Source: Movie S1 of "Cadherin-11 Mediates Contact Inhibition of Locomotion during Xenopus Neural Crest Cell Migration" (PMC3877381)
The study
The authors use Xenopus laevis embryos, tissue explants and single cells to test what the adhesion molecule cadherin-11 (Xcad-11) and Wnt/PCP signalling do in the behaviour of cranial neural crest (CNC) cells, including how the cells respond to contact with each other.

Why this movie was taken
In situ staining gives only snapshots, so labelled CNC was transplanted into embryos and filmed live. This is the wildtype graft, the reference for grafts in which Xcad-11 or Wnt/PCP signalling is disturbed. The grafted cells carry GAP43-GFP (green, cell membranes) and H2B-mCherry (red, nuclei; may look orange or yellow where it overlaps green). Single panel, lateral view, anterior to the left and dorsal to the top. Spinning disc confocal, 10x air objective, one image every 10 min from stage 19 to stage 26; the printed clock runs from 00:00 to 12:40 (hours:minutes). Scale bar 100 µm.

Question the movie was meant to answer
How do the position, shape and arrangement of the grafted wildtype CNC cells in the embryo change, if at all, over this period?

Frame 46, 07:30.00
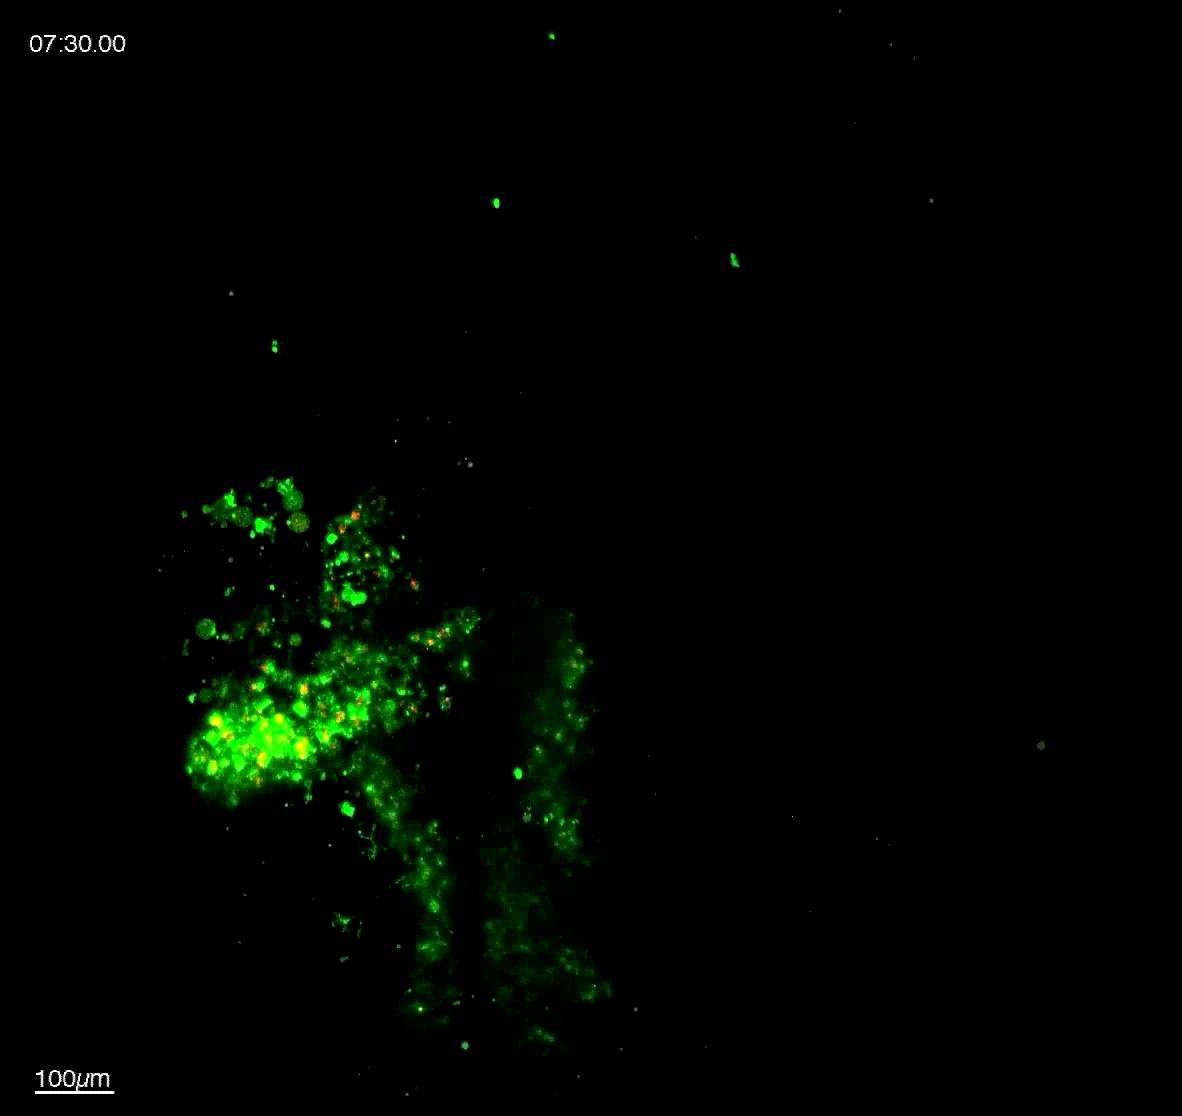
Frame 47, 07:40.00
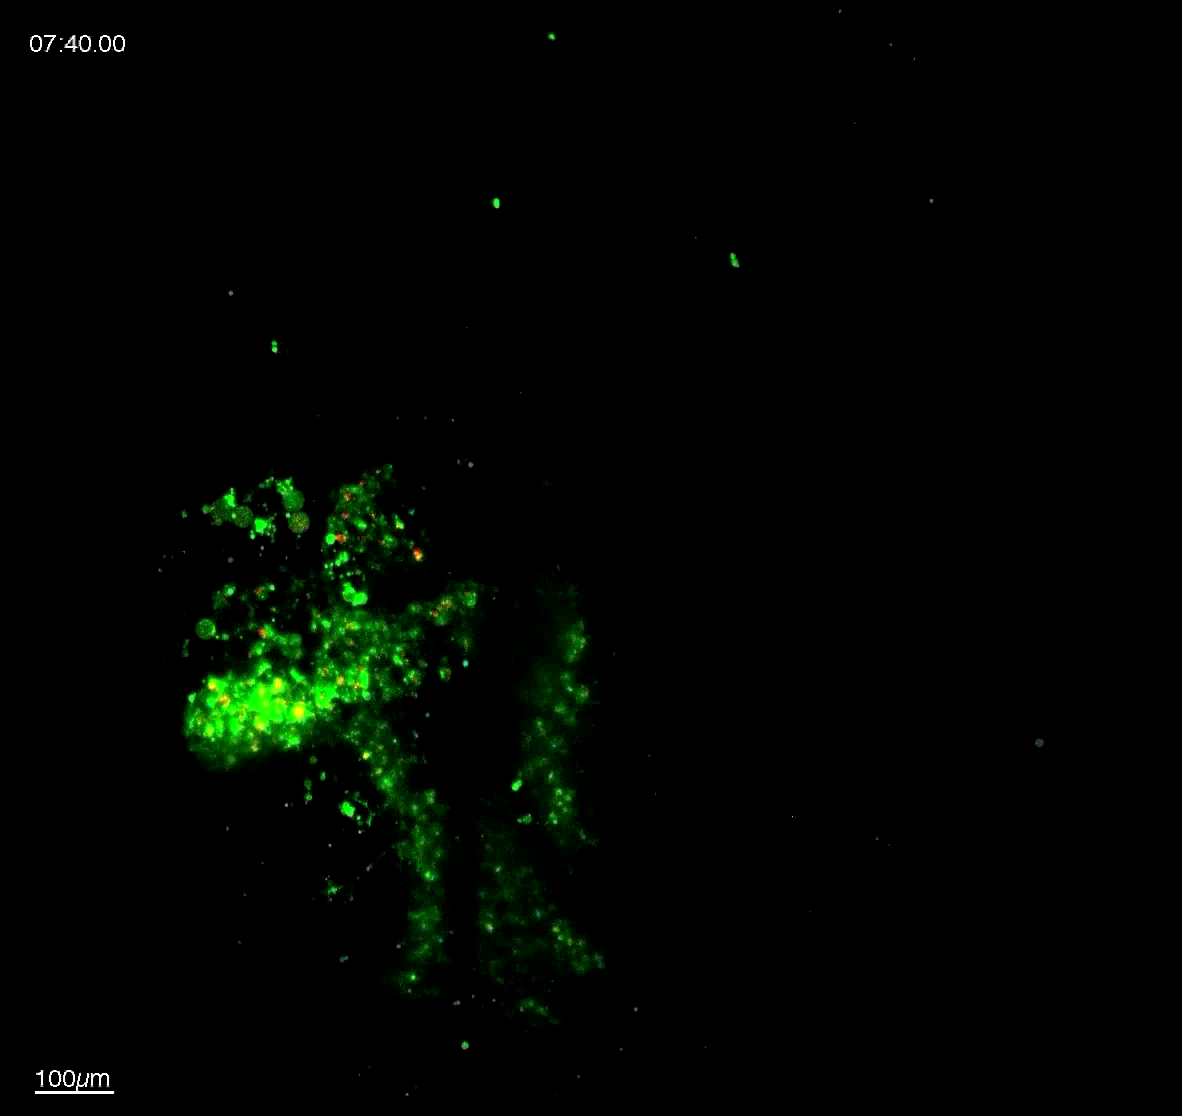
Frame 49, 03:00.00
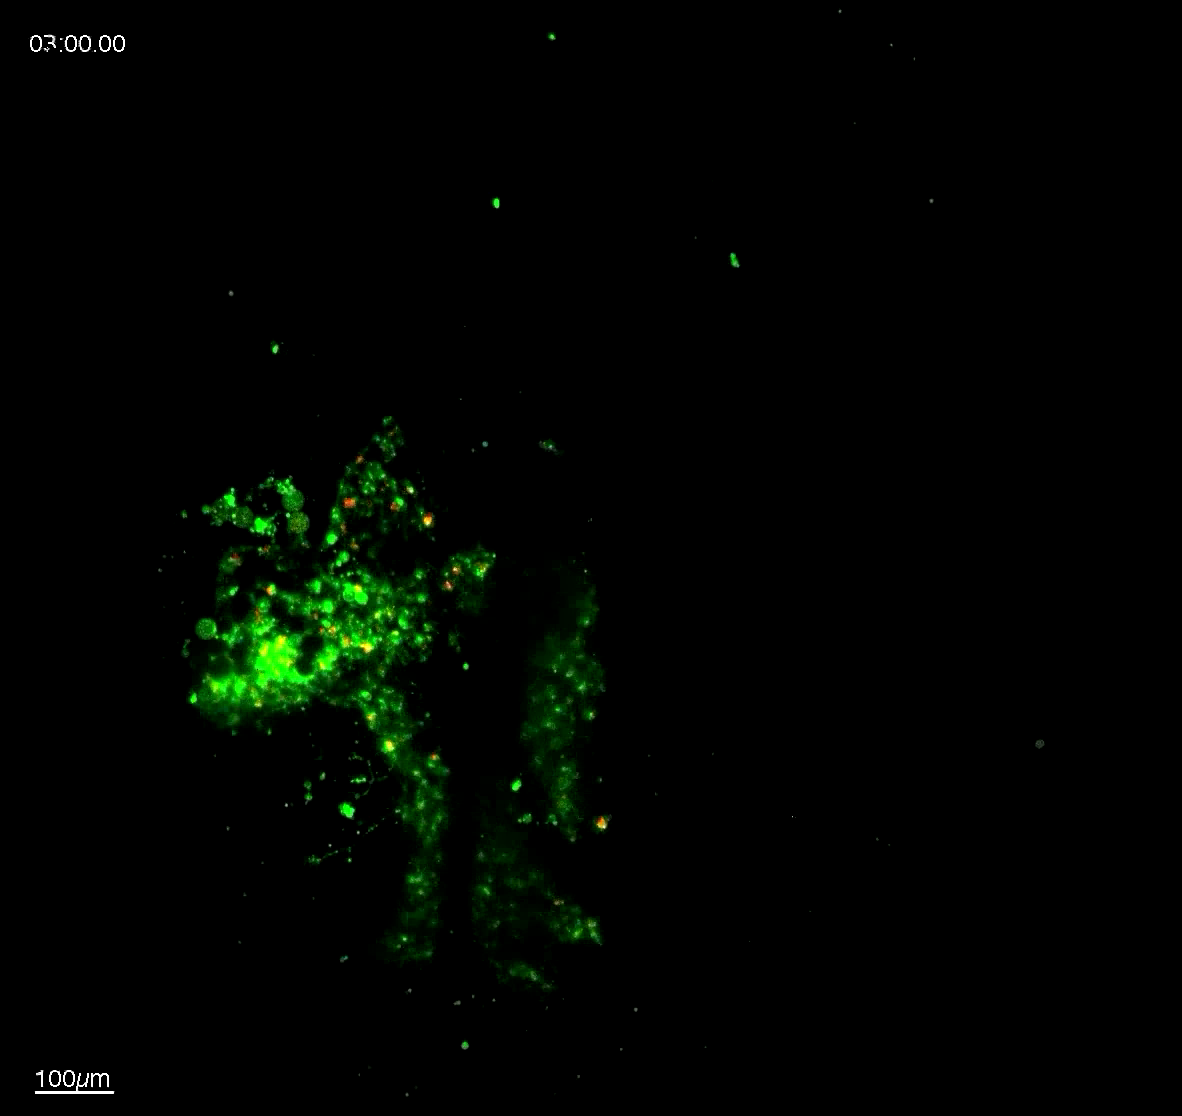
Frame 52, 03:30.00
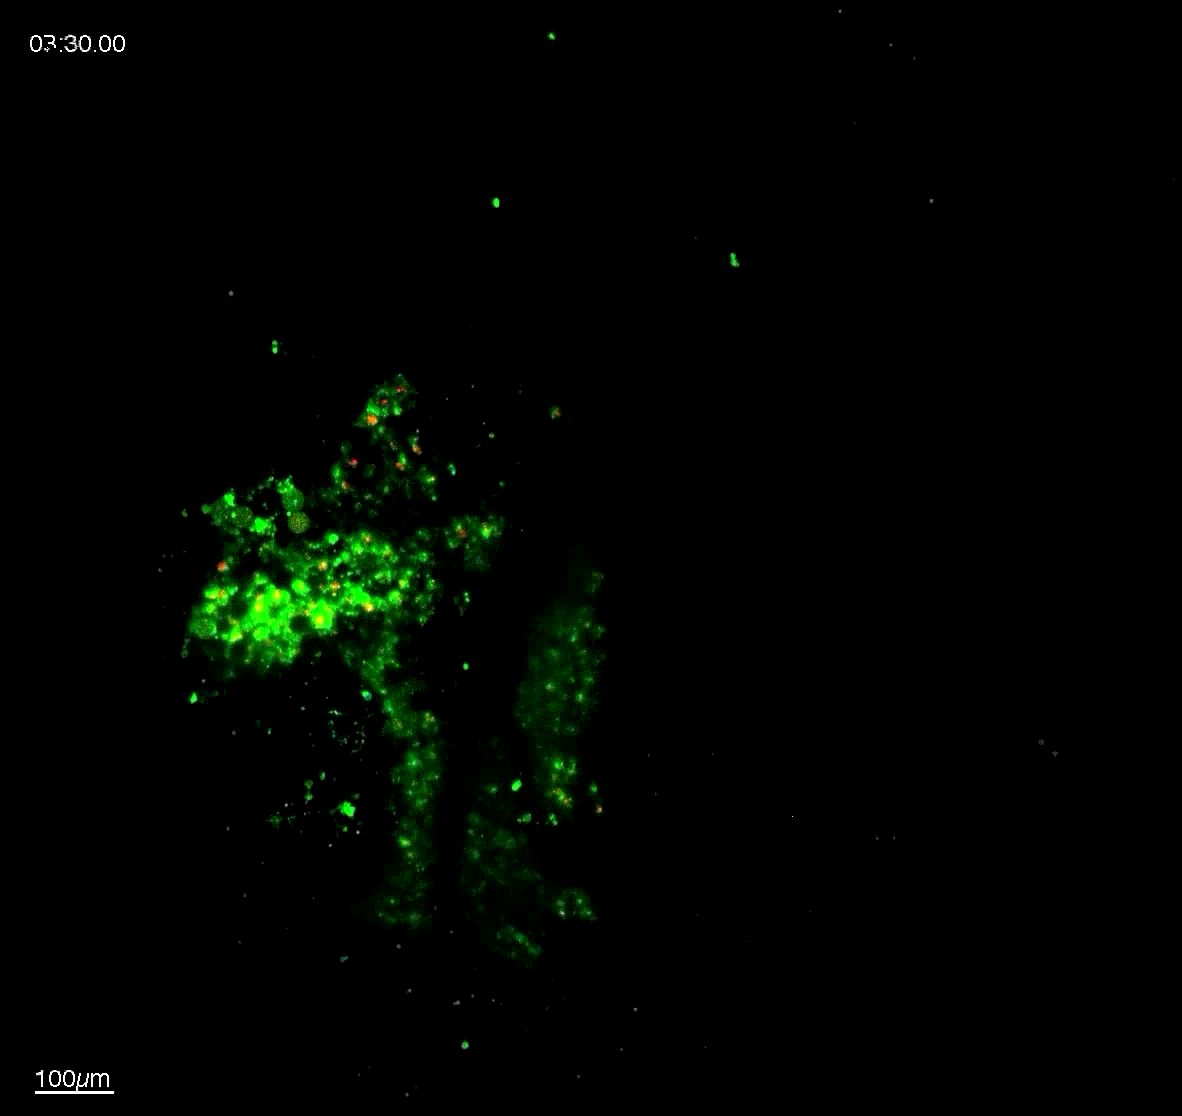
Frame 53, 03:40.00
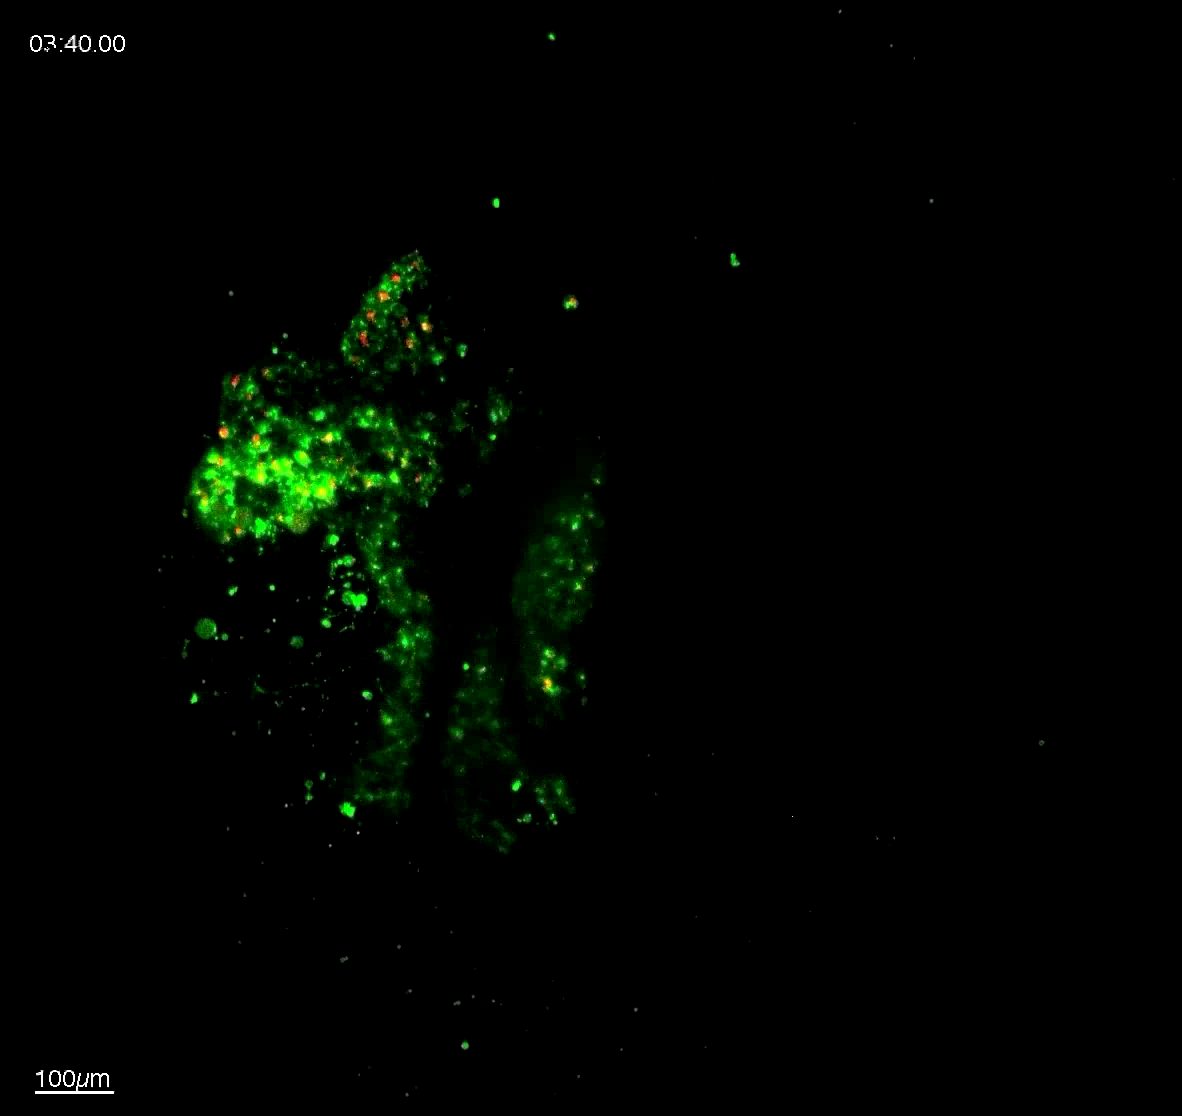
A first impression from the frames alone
Beaded GAP43-GFP threads and dotted arcs lie over the presumptive eye for hours. Seen: fine dotted lines and arcs appear beside the front stream's anterior flank. They form a partial dotted outline by frames 49-52, a looser network in frames 55-57 and scattered arcs in frames 66-77. They ride along with embryo slips while shed cells stay put, so they are attached to the embryo. They last at least four hours, longer than a typical filopodium. Inference: crest cells may have left retraction fibres or membrane beads (migrasome-like) as they skirted the optic vesicle. Alternatives are very thin long protrusions, early axons from labelled neurogenic cells, or crest membrane taken up by unlabelled eye or ectoderm cells. The notes describe the threads but do not explain their persistence or beading.

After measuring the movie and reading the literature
Growing nerve-like threads cross the frog embryo's eye
In one filmed embryo, thin beaded green threads grow forward out of the grafted cell stream across the future eye; the one we could measure advanced about 60 micrometres per hour behind a splayed tip, which looks more like an early nerve fibre than scraps left by crawling cells, though no nerve marker was tested.

What cannot be settled comes first. This is one embryo with one measured thread tip, no neuronal marker, no usable nuclear test at the tip, and no second wildtype graft movie. None of the three disturbed-graft movies shows such threads, but none has a normal front stream either.

Within those limits the first reader saw something real. After correcting for embryo slips, a bud leaves the anterior flank of the front stream by frame 38. Over the next two to three hours it becomes a thin beaded thread, still joined to the stream, with a splayed, forked tip moving over the presumptive eye. The kymograph shows one straight advancing edge, reaching about 175 µm at 61-63 µm/h. The first tracker failed, and the shifted control tracks are not independent nulls, so the speed rests on the kymograph and the images. A second, dorsal process with a tufted tip is seen by eye only. Several beaded lines remain to the end.

Two parts of the observation need narrowing. At each of ten slips, 38-55% of the dots stayed put: shed debris outside the embryo. The rest fit the embryo's motion best at nearly the stream's own shift in 11 of 12 steps. The beads are mostly not fixed: agreement falls close to chance by 30 min, though a minority may persist, and no fixed-bead control was run.

The lead interpretation, retraction fibres or migrasomes, is not supported. Such fibres mark where a cell has been, yet no labelled cell mass lay over the eye beforehand and the tip moves away from the stream. The reader's listed alternative, early axons, fits better: steady extension, splayed tip, anchored beaded shaft, and the path of an ophthalmic or profundal nerve. Published frog mandibular axons start at stage 24, an ophthalmic branch exists by stage 28, and zebrafish sensory central axons reach 50 µm/h. Against it, onset here interpolates to about stage 22-23, the first bud is thick, and chick crest-derived trigeminal neurons appear late, so placodal cells may have come with the graft. I put axons at about 60% and a very long non-neuronal crest protrusion at about 24%.

The paper does not mention the threads. Both figures of live grafts were opened; Figure 2A draws an eye outline over the spot and Figure S2A cannot resolve them. The likely answer is ordinary development caught by chance. A tubulin stain of such a graft at stages 22-26 would decide.

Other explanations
(1) Very long branched non-neuronal crest protrusion, or a thin leader cell with a drawn-out tail: about 24%. For: arises from the crest stream; thick bud that thins as it extends; missing nucleus not conclusive. Against: steady extension of about 175 µm over 3 h, later further anchored lines, no cell body seen. (2) Retraction fibres/migrasomes: about 9%. For: beading and branching; chick crest makes them in culture (PMC9270958); some beads may persist (0.10 vs 0.05 at 60-90 min). Against: no labelled cell mass over this area before frame 36-38, and the tip moves away from the stream. Bead turnover is only weak evidence, lacking a control. (3) Membrane uptake by host eye/ectoderm: about 3%; could explain scattered puncta and box-like outlines at frames 49-52, not an advancing tip. (4) Off-embryo debris or other artefact: accounts for about 40-55% of puncta; as the whole explanation about 4%.

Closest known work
Nearest: PMC1899173 (opened), Xenopus mandibular trigeminal axons leave at stage 24 and reach the cement gland by stage 29; same head region and period, but fixed tubulin staining and another branch. Left as new, if neuronal: a live speed and an earlier onset in one grafted embryo. PMC5665465 (opened): Xenopus trigeminal/profundal placodes, ophthalmic branch at stage 28, fixed. PMC12070061 (opened): chick ganglion from placode and crest, placodal axons first. PMC3121664 (opened): zebrafish Rohon-Beard central axons 50.3 µm/h in the fast phase; other neuron, other species. PMC12114523 (opened): pearled, dynamic zebrafish sensory axons. PMC9270958 (opened): chick crest retraction fibres and migrasomes in culture; beaded and branching but left behind cells. PMC2805760 (abstract only): zebrafish trigeminal axon regrowth.

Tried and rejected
All-debris explanation: rejected for threads, accepted for about half the puncta. Connected-signal tip tracker: failed, replaced. Shifted tracks as speed nulls: not usable, one gave 55 µm/h and one lies on the second process. Random-shift percentile as a test of co-movement: unfair to an optimised shift, replaced by the 11 of 12 count. Fixed beads: near chance by 30 min but without a fixed-bead control. Red-channel nucleus test: inconclusive. Searches for live Xenopus trigeminal axon outgrowth or its rate found none. Not run: automatic tracking of the second tip, an automatic thread detector on S2-S4.

